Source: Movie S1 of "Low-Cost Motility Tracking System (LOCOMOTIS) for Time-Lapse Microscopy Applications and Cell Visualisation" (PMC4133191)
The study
The authors build a time-lapse system from inexpensive inverted USB digital microscopes, with an external LED light, a heated chamber and open-source software, and test it by filming and tracking several cell types: snail hemocytes, mouse Sertoli cells and human breast cancer cells.

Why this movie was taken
It is one of the cell tracking tests. Primary hemocytes (immune cells) from the freshwater snail Biomphalaria glabrata, in hemolymph diluted 50% in snail saline and settled for 30 minutes at 27°C, are on a 0.01% poly-L-lysine surface; another movie shows hemocytes attached to an uncoated plate. No chemoattractant, stain or fluorescent marker: grey levels are transmitted light only. Single panel, converted to 8-bit and stabilised against drift in ImageJ. One image per minute for about 1 h (the file has 66 frames). No clock or scale bar; at the tracking magnification the 640-pixel width is stated as 0.99 mm, about 1.5 µm per pixel. Lighting may be uneven.

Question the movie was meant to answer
Can this system follow individual hemocytes on this surface, and how, if at all, do they move over the hour?

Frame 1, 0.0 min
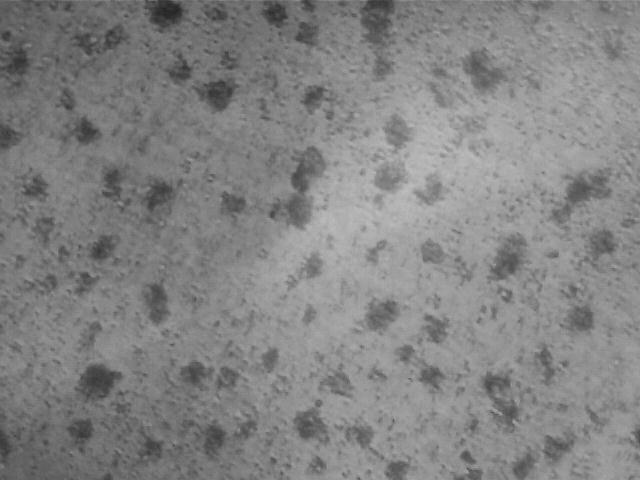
These are hemocytes, the circulating immune cells of *Biomphalaria glabrata*, newly moved from hemolymph to a coated surface. In other work, most are hyalinocytes, about 35 µm across when plated, which adhere strongly and send out long pseudopodia; blast-like cells are about 8 µm, round and poorly adherent, and granulocytes are a minority of which only some spread (PMC9484523). Authors disagree on these types, and both hyalinocytes and granulocytes have been linked to phagocytosis and encapsulation. Crawling needs a balance: actin pushes the front outward, adhesions grip, and myosin helps release the rear. Poly-L-lysine is positively charged and holds the negatively charged cell surface without needing specific receptors, so it may anchor cells firmly enough to hinder that release. With no chemoattractant, any movement should be spontaneous, and the hour tests whether cells travel, merely reshape, or stay put.

After 30 minutes of settling, the hemocytes already lie scattered over the surface, with no common orientation. Many dark bodies have ragged, lobed margins and measure roughly 30–60 µm across by the stated scale. The smaller of these match single spread cells, while the largest, and the paired or elongated ones, are probably small clusters. The many specks of several micrometres between them could be small unspread cells, fragments or hemolymph particles. Without a stain, cell type and viability cannot be assigned, and one frame cannot show motility.

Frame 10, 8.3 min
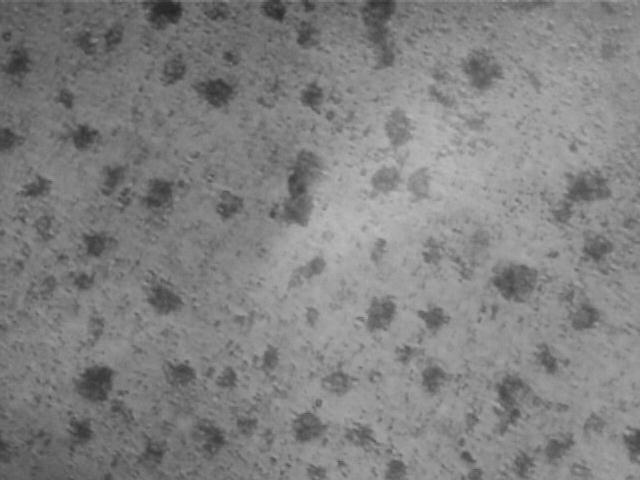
Most hemocytes are holding their ground while reworking their edges, and a few shift position. So poly-L-lysine has not frozen them: actin probably keeps pushing out and withdrawing protrusions while the bodies stay anchored. Several bodies keep the same place but show new spiky or lobed margins, and elongated ones, including one that began two-lobed, draw into compact, star-like forms, as expected if contractile actomyosin pulls in extensions faster than new ones grow.

The clearest change is in a large body right of centre. It withdraws its upper lobe, takes in the ring-like small body below it, and gathers into a rounder mass centred about 35–40 µm from its start, roughly half a body length. Reshaping accounts for part of that, so it is not yet clean crawling. Two pale bodies above centre also close their gap by some 10 µm, which could be chance or early aggregation.

Meanwhile a new pale body appears on speckled surface right of centre at about 4 min, shifts some 30 µm per minute for two minutes and then stops by 5.5 min. That is much faster than its neighbours move, so it is probably a hemocyte drifting in the fluid and only now settling. No common direction appears among attached bodies, consistent with no imposed gradient and no bulk flow moving them.

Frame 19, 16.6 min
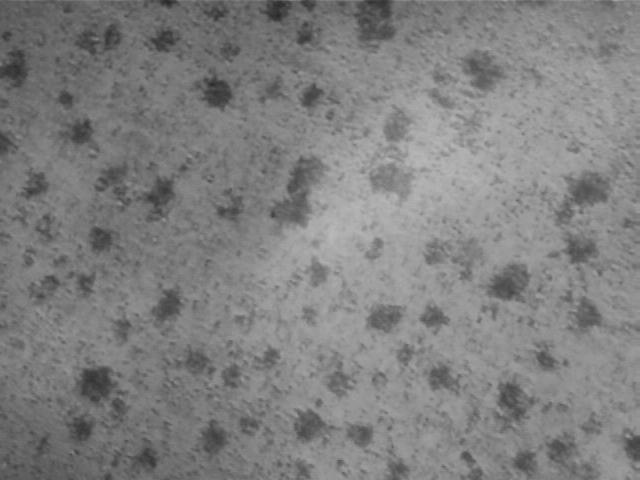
Some hemocytes are now truly crawling, so the coating slows or stops only part of the population. A small hemocyte in the lower left ends about 40 µm nearer its right-hand neighbours, most of it in a burst at 11–15 min of some 12 µm/min. Another, near the upper left, advances almost 50 µm toward the top edge, half of it in the last two minutes at a similar pace; a large dark body ahead of it slips out of the field there. Both crawlers move at least their own length, beyond what edge reshaping explains, probably by cycles of protrusion, grip and rear release. Bursts separated by pauses suggest that detachment limits the pace.

The two pale bodies above centre make contact by about 11–13 min and then draw together into one lobed mass. This strengthens the case for aggregation, though their separate membranes cannot be resolved and fusion is not shown. The long body at the top edge also shortens: its lower end, a dark lobe held by a narrow bridge, is drawn up into the main mass by about 12 min, probably a bridged neighbour pulled in by contraction rather than a simple tail. The large body right of centre stays put after its earlier shift, while the pale newcomer beside it spreads toward a neighbour. Directions remain mixed, suggesting spontaneous, cell-by-cell motility.

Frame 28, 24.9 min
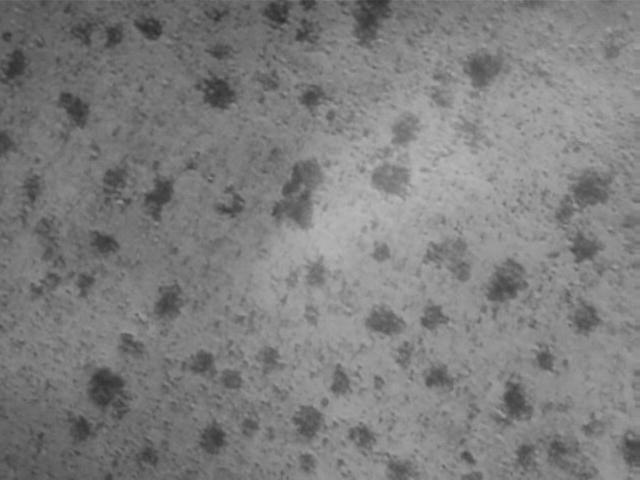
Crawling hemocytes are now meeting and sticking, so spontaneous motility seems to be feeding aggregation. Near the left edge, a hemocyte advances some 25–30 µm, roughly 3–4 µm/min, to a smaller, nearly stationary one. They touch by about 24 min and form one elongated body. In the lower left, the largest hemocyte or clump shifts about 15 µm onto its small neighbour, and right of centre the pale late arrival pulls in against its pale neighbour.

Probably protrusions make first contact, cell–cell adhesion holds, and actomyosin tension pulls the bodies in. Whether cells sense one another or collide by chance is unclear; in such a crowded field, random crawling could suffice. The central dark pair shows a cleft at 19–22 min that partly closes again, suggesting its members remain distinct.

The hemocyte near the upper left that had burst toward the top edge slows but keeps going, compact and another 30 µm on, mostly after 19 min. It now lies about 80 µm from where it began, so at least one cell does travel. Many others only reshape in place, so motility remains uneven and without common direction.

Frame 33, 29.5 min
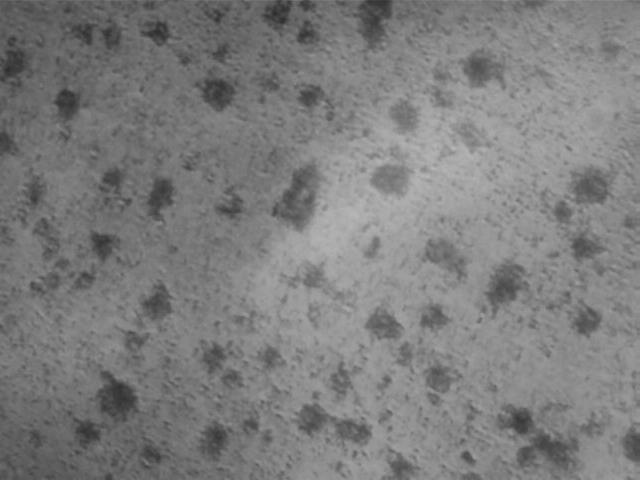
Several hemocytes make contact in a single step between 24.9 and 25.8 min, faster than crawling explains. Near the lower right, a dark hemocyte or clump jumps about 50 µm onto neighbours below it, forming a chain, and a small hemocyte above disappears. In the lower centre, a small body vanishes as a bridge appears between two larger ones, so it may be the bridging cell. The tiny specks are rearranged around both sites, and are thinned out lastingly where the lower-right cell had been, while those over most of the field stay put. A brief local disturbance of the fluid, sweeping weakly held cells together, therefore seems likelier than crawling; cells already linked by unseen threads could also have recoiled and dragged specks with them.

What follows is slower. The dark upper member of the lower-right chain parts again from the bodies below by about 29 min, so touching did not make a firm bond, whereas the lower-centre bridge holds.

Elsewhere the largest lower-left clump moves nearly 20 µm, mostly early, absorbs its small neighbour into its outline and keeps a tail-like projection behind. The central pair's cleft narrows further. Contact is not inevitable: above centre, one pale body rounds up and drifts about 20 µm away from another, and near the right edge a small body separates from its larger neighbour.

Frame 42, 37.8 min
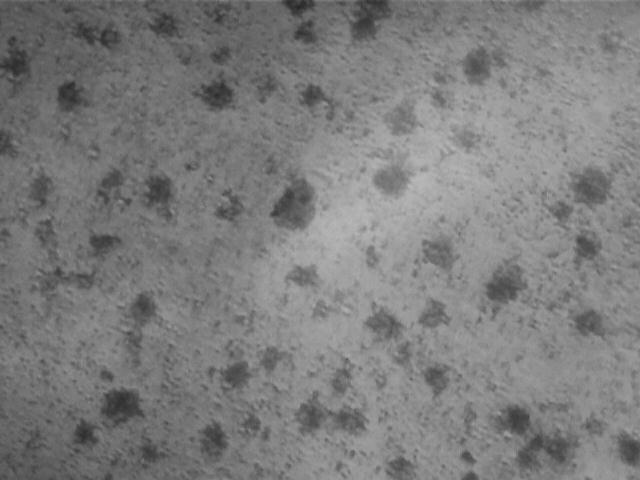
Aggregation continues, now mainly as tightening after contact. Left of the lower centre, a hemocyte extends to its smaller neighbour by 31–32 min; they form one elongated body, then round up at roughly the smaller one's original place by 37–38 min. This order fits adhesion first, then actomyosin contraction, with the smaller partner perhaps better anchored. The central pair follows the same course: its upper lobe draws in, its length falls by about a fifth and its cleft fades, though separate cells may persist inside. Above the largest lower-left clump, another hemocyte shifts about 20 µm and becomes linked to a small body below, while small bodies near the left edge join in a chain.

Contact need not compact: the lower-centre pair stays bridged, and the lower-right chain partly reopens into separate lobes, so some bonds are weak or reversible. The largest lower-left clump loses its tail, and a small body remains near the former tip, perhaps a shed fragment or a cell left behind.

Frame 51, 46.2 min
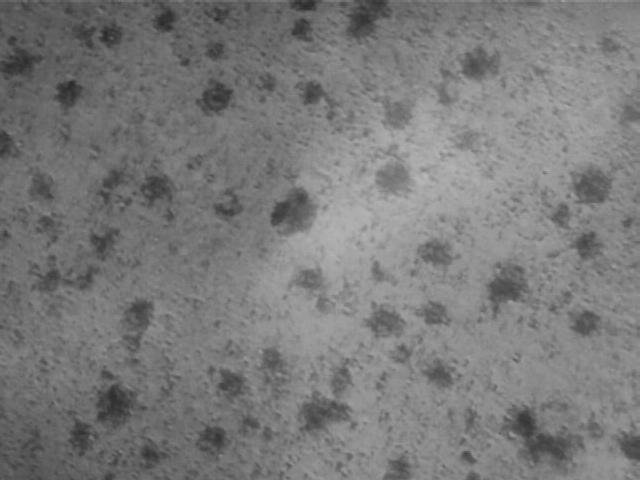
Aggregates are now tightening and recruiting neighbours, while few hemocytes crawl far. The lower-centre pair, which had stayed bridged, thickens its link into one broad mass by 42.5 min and shortens as it does so, from roughly 110 µm to about 90 µm by then and just under 80 µm by 46 min. Its bridge was therefore a slow stage rather than a stable endpoint, probably because adhesions to the coating resisted actomyosin tension until some released. The reopened lower-right chain also closes up by 42.5 min and then links firmly to the dark body above it by 45 min.

Smaller contacts follow the same pattern: the hemocyte above the largest lower-left clump joins more broadly with the small body below, and that clump extends back toward the small body left near its former tail. Near the centre, a pale hemocyte and its lower neighbour become nearly continuous.

The central pair also keeps compacting, its length falling from about 88 to 75 µm, yet from about 42 min it shows a pale notch, with a dark lobe beside a paler one. So shortening has not erased its parts. This supports distinct members inside, though thinning or spreading of one could look similar.

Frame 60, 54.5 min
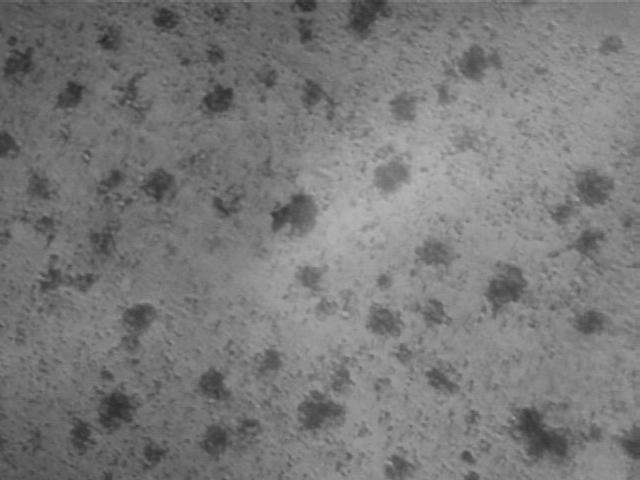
Aggregation now runs both ways, with firm bonds compacting while looser ones part. In the lower right, the dark hemocyte or clump and the chain below it pull into one continuous mass by about 50 min, and the lower-centre mass rounds further, consistent with sustained actomyosin contraction. By contrast, the pale hemocyte near the centre separates again from its lower neighbour. The body above the largest lower-left clump gathers into a broad cap, leaving a narrower link to its partner. In the central pair, the notch deepens around a shrinking dark lobe, favouring two members that never fused.

A second abrupt step comes between 48.9 and 49.8 min. Near the upper left, a ragged body appears on bare surface just as a small body over 100 µm away vanishes, and the tiny specks shift along a narrow, broken track several hundred micrometres long, from the vanished body past the ragged one toward the lower centre. Something local, a thread of flow or a passing object, probably swept along that line and may have carried the body, rather than the hemocyte crawling there.

Crawling persists, but weakly: a hemocyte left of the lower-centre mass moves about 25–30 µm away from its pale neighbour, of which some 11 µm falls in that same step. The rest, about 2 µm/min, is gradual and more safely its own movement.

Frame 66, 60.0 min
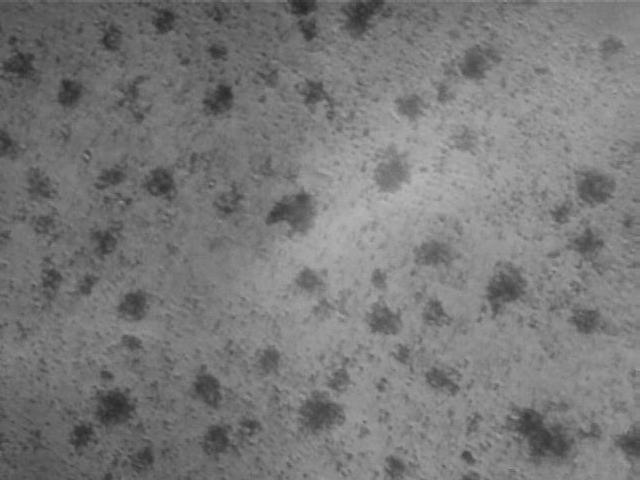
Weak links between hemocytes are now giving way, and freed partners round up or move off. Above the largest lower-left clump, the cap-shaped hemocyte or cluster thins its link to the small body below by 56 min and breaks it by 57 min. It then rounds up some 20 µm away while the small body stays put. Near the left edge, the small-body chain splits by 56 min, and its right-hand member compacts. Probably actomyosin contraction overcame weak cell–cell adhesion while the coating held the left-behind partner.

Stronger contacts hold: the lower-right mass stays continuous, and the lower-centre one becomes rounder. In the central pair, the dark lobe broadens into a wedge against its paler neighbour, so its earlier shrinkage was reversible reshaping. The ragged body that appeared near the upper left keeps its place, consistent with attachment.

A few bodies shift 10–15 µm in mixed directions. Over the hour, then, these hemocytes make short, intermittent moves and reversible contacts, with aggregation more evident than long-distance travel.

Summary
Hemocytes on this surface behave as anchored, contractile cells that sometimes crawl and readily stick to one another. Probably actin pushes edges out, the coating and cell adhesions hold them, and actomyosin draws bodies in, though none of these molecules is visible. At 0 min the ragged bodies, single cells or small clusters, lie scattered. By 8 min most reshape in place and a pale late arrival has settled right of centre; by 16.6 min a few have crawled about 40–50 µm in bursts, and two pale bodies above centre have met and joined. Contacts multiply from about 20 min. Some, including a lower-right chain, form in one abrupt local step at 25–26 min that also moves the specks around them. From 30 to 55 min aggregates mainly compact: the central pair shortens from about 107 to 75 µm by 46 min, and the lower-centre pair goes from a bridge at 29.5 min to a broad mass at 46.2 min and a rounder one at 60 min. Weak links break late, notably at 56–57 min. Separate bodies fall by roughly a tenth to a fifth, nearly all before 40 min; many end near their starting places, with no common direction.

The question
Partly. Well-separated bodies can be followed from minute to minute, and they show that hemocytes can move on poly-L-lysine. Of about 26 bodies followed for the whole hour, the median ends only some 15 µm from its start, in mixed directions. A minority go 45–65 µm, and one near the upper left reaches about 80 µm in its first 25 min. Movement is intermittent: many moves run at 2–4 µm/min, with bursts near 12 µm/min at 11–17 min. A later study using the same tracking system plots mean hemocyte speeds with fits near 2–2.5 µm/min (PMC9493456). Tracking individuals is less secure. Many bodies may be clusters, contacts merge outlines (16.6, 29.5 and 46.2 min), and some bodies jump or vanish between frames (at 25–26 and 49–50 min). So aggregate motion or passive displacement may be mistaken for cell motility. This movie alone cannot show whether the coating changes motility.

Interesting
1. Hemocytes touch, bridge and then compact, as in the lower-centre pair (29.5–60 min). This could be early nodule formation without an added parasite. Compaction is clear; the mechanism is a guess, and the first contact came in the abrupt step. Test it with membrane and actin labels, and with blebbistatin or divalent-cation chelation.

2. Contacts differ in strength: the central pair keeps a notch and a dark lobe at 46.2 and 60 min, and the cluster above the largest lower-left clump lets go of its small partner. Members probably stay separate and adhesion may vary with hemocyte type. I am fairly sure of the reversibility, but unsure about type. Two-dye mixing, with later subtype staining, would test both.

3. Twice, at 25–26 and 49–50 min, bodies jump, vanish or appear within one frame while specks shift only locally, the second time along a track several hundred micrometres long. Weakly held hemocytes may be swept and resettled by flow or a passing object, so some aggregation may be started passively; recoil of linked cells is an alternative. The events are clear, their cause is not. Faster imaging of sparsely labelled cells, with tracer beads to reveal flow, would distinguish these.

